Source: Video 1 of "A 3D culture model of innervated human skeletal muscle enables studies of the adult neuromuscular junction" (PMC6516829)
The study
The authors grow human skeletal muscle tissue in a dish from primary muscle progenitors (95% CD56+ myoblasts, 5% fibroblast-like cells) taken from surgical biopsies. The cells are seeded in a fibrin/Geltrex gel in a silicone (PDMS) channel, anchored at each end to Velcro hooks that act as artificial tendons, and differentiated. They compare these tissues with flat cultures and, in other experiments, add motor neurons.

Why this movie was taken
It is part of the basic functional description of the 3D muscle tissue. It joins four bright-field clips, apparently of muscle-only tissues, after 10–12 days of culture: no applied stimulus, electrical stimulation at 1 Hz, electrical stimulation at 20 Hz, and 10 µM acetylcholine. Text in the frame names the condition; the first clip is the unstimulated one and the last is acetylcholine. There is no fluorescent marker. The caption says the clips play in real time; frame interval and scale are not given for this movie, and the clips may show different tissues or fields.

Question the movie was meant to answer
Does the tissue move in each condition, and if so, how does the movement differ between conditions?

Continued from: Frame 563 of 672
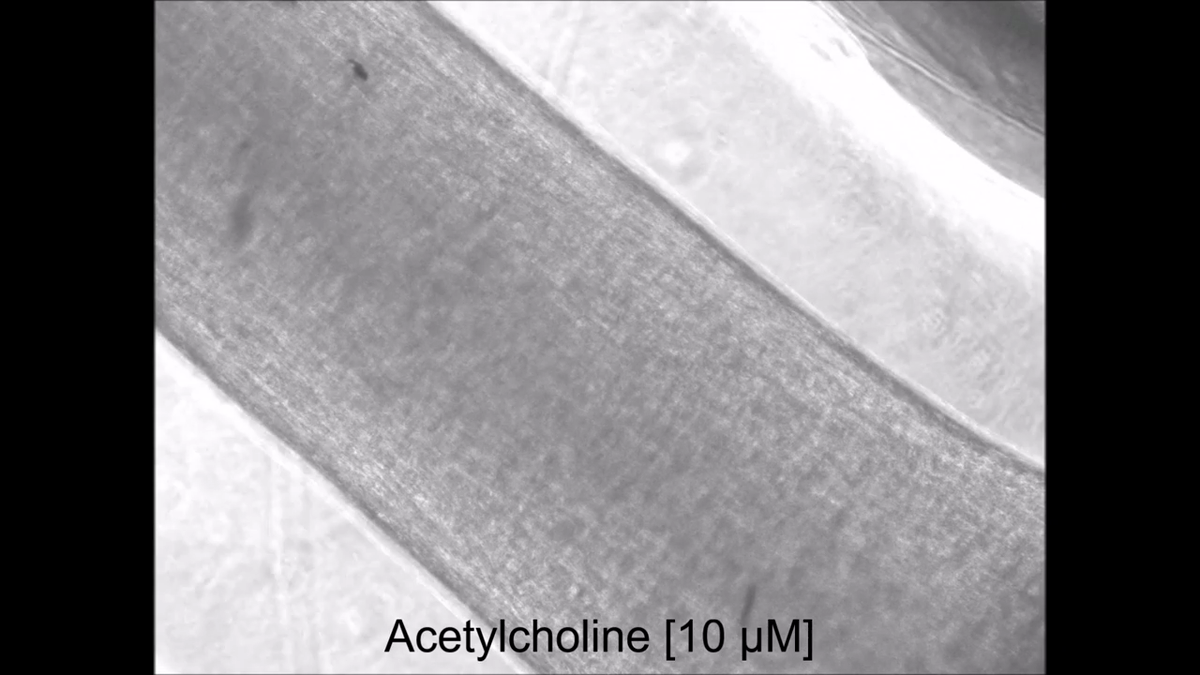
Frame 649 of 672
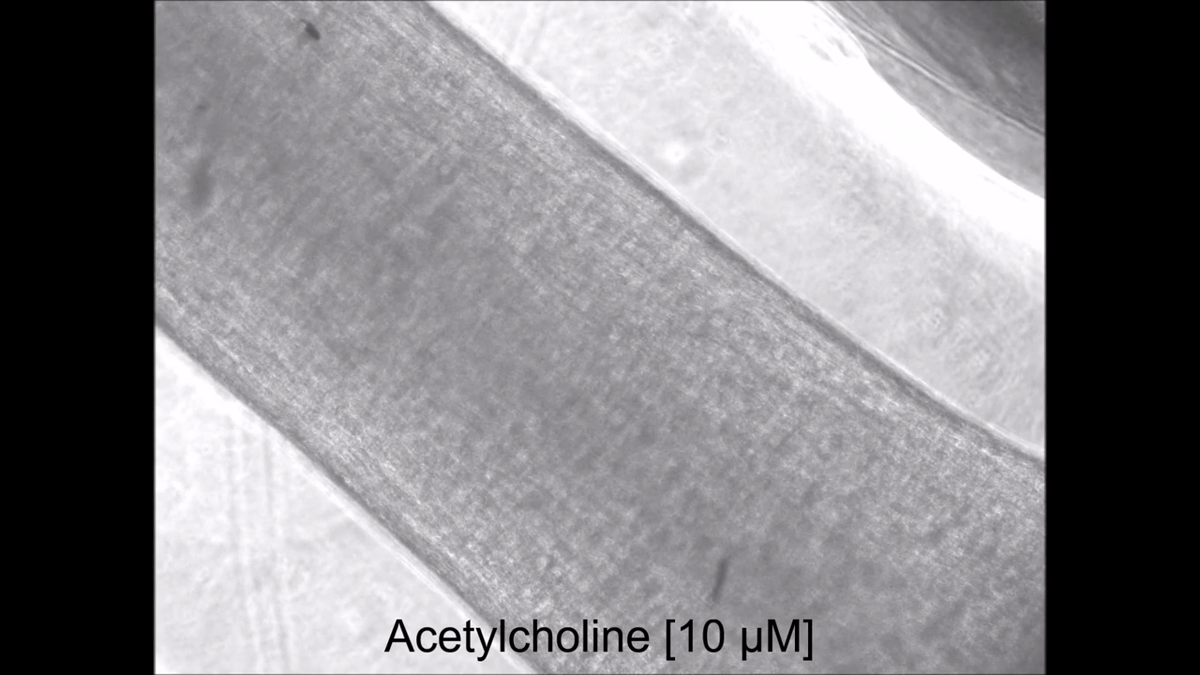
The myotubes now contract in the acetylcholine clip and hold the pull. The tissue specks creep along the strip from the start of this stretch, slide much faster between about frames 575 and 603, and edge on to a maximum near frame 627, while a bright spot beside the tissue keeps its place. The farthest-moving specks travel about 15% of the strip's width. A nudge from moving fluid should have sprung back, so the held, mainly lengthwise shift favours muscle force, although a shifted anchor cannot be excluded.

The specks nearer the end they are pulled toward travel farther, so this segment lengthens by about 3%. Stronger shortening probably lies outside the field, stretching this part.

Acetylcholine probably opens nicotinic receptors across many myotubes, and the depolarisation triggers repeated calcium release. The slow start and plateau resemble the 20 Hz response more than 1 Hz twitches, and fit gradual recruitment as drug diffuses inward with asynchronous firing. In similar nerve-free human muscle bundles, acetylcholine gave force similar to electrical tetanus, and tubocurarine blocked it (PMC4337710), so working receptors are likely here too. From about frame 627 the leading specks slip back slightly, so the pull may already be easing, but most of it is still held.

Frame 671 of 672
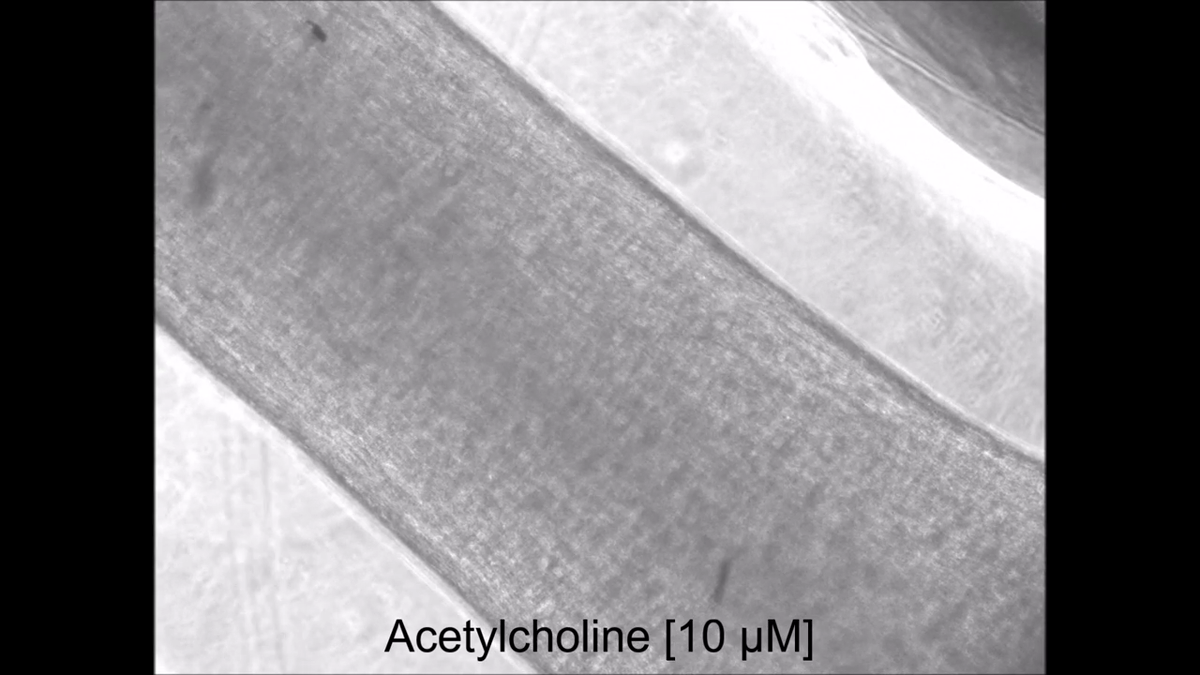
The acetylcholine contraction is still largely held, but it keeps easing. The tissue specks at one end creep a short way along the strip towards the opposite end, gradually over the whole stretch and slightly faster near its close. The speck near that opposite end moves about half as much, and the bright spot beside the tissue stays fixed. The segment therefore loses a little of the length it gained during the pull, as expected if the stronger shortening outside the field is weakening. Fresh shortening by the myotubes within this segment could look the same.

If this is early relaxation, desensitising nicotinic receptors, sodium channels inactivated by sustained depolarisation, or acetylcholine breakdown by cholinesterase could each contribute; the movie cannot separate them. It ends with roughly 85–90% of the peak displacement still held.

Across the clips, the muscle makes only tiny, scattered twitches without stimulus, twitches as a whole at 1 Hz, fuses its contraction at 20 Hz and holds a slower pull with acetylcholine. That supports working excitation–contraction coupling and probably functional receptors without a nerve, although different tissues may be shown.

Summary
Biopsy-derived myotubes, probably fused and aligned along the strip, pull against anchored ends, so force appears as tissue displacement. Times are frame numbers because the interval is not given. In the unstimulated clip (frames 1 to about 178), one margin jerked lengthwise every 12–16 frames and the whole strip swayed sideways about every 20, each by only about 0.3% of its width; small groups of myotubes were probably firing independently. Under 1 Hz stimulation (about 179–357), the strip made similar-sized twitches of about 1.5% of its width, spaced 34 shortening to 29 frames, each almost fully relaxing before the next. Calcium release and reuptake therefore probably nearly finished within each cycle. Under 20 Hz, the strip was still until 389, was hauled lengthwise by more than a third of its width, held a slowly creeping plateau at about 431–455, recoiled quickly at about 461–471 and slowed by about 508, still a seventh of the pull short of its start. This fits summation into tetanus, then SERCA-driven calcium clearance and elastic recoil. In the acetylcholine clip, the strip was still until about 560, crept, slid fastest at 575–603, peaked near 627 and eased slightly by 671. Nicotinic receptors probably drove this without a nerve.

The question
The movie largely answers the question: tissue moved in all four conditions, in different ways. Unstimulated movement (1–178) was tiny, unsynchronised and strongest at one margin; the still floor beside the strip argues against a stage shift, though slight sway in the medium could contribute. At 1 Hz the strip made separate, coordinated twitches (179–357). At 20 Hz it made one large, held contraction (389–457), with incomplete return by 527. With acetylcholine, a slower pull was mostly held to the end (561–671). The strips in the 20 Hz and acetylcholine clips were still before their responses, so spontaneous twitching is not constant in every tissue or moment. Amplitudes can be compared only roughly, since tissue, field and magnification may differ. There is no vehicle control, and fluid or anchor disturbance could contribute to the acetylcholine shift.

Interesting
First, the unstimulated strip has two rhythms: lengthwise jerks at one margin, fast out and slow back, and a slower sideways sway of the whole strip (1–178). I am confident of the movement, moderately so that it is unsynchronised firing by separate groups of myotubes. Calcium imaging of the whole strip, with a sodium-channel blocker and tubocurarine, would test whether it is intrinsic. Similar human bundles twitch spontaneously early in differentiation (PMC4337710).

Second, during the acetylcholine pull the visible segment lengthened by about 3%, then lost a little of this from about 627. Stronger shortening elsewhere may stretch weaker or less exposed myotubes, and the easing could reflect receptor desensitisation, sodium-channel inactivation or acetylcholine breakdown. I am fairly sure of the stretch and the small easing, not of their causes. Whole-strip bead tracking with calcium imaging, longer force recordings, carbachol, and vehicle and tubocurarine controls would test these.

Third, recoil after 20 Hz had a fast phase and a slow tail, with a brief check at 471–473, and left the strip about a seventh of the pull short at 527. Calcium clearance may set the fast phase and matrix viscosity the tail and the shortfall; the mechanism is a guess. Simultaneous calcium and force recording, with partial SERCA inhibition or passive stretch–release, could separate them.

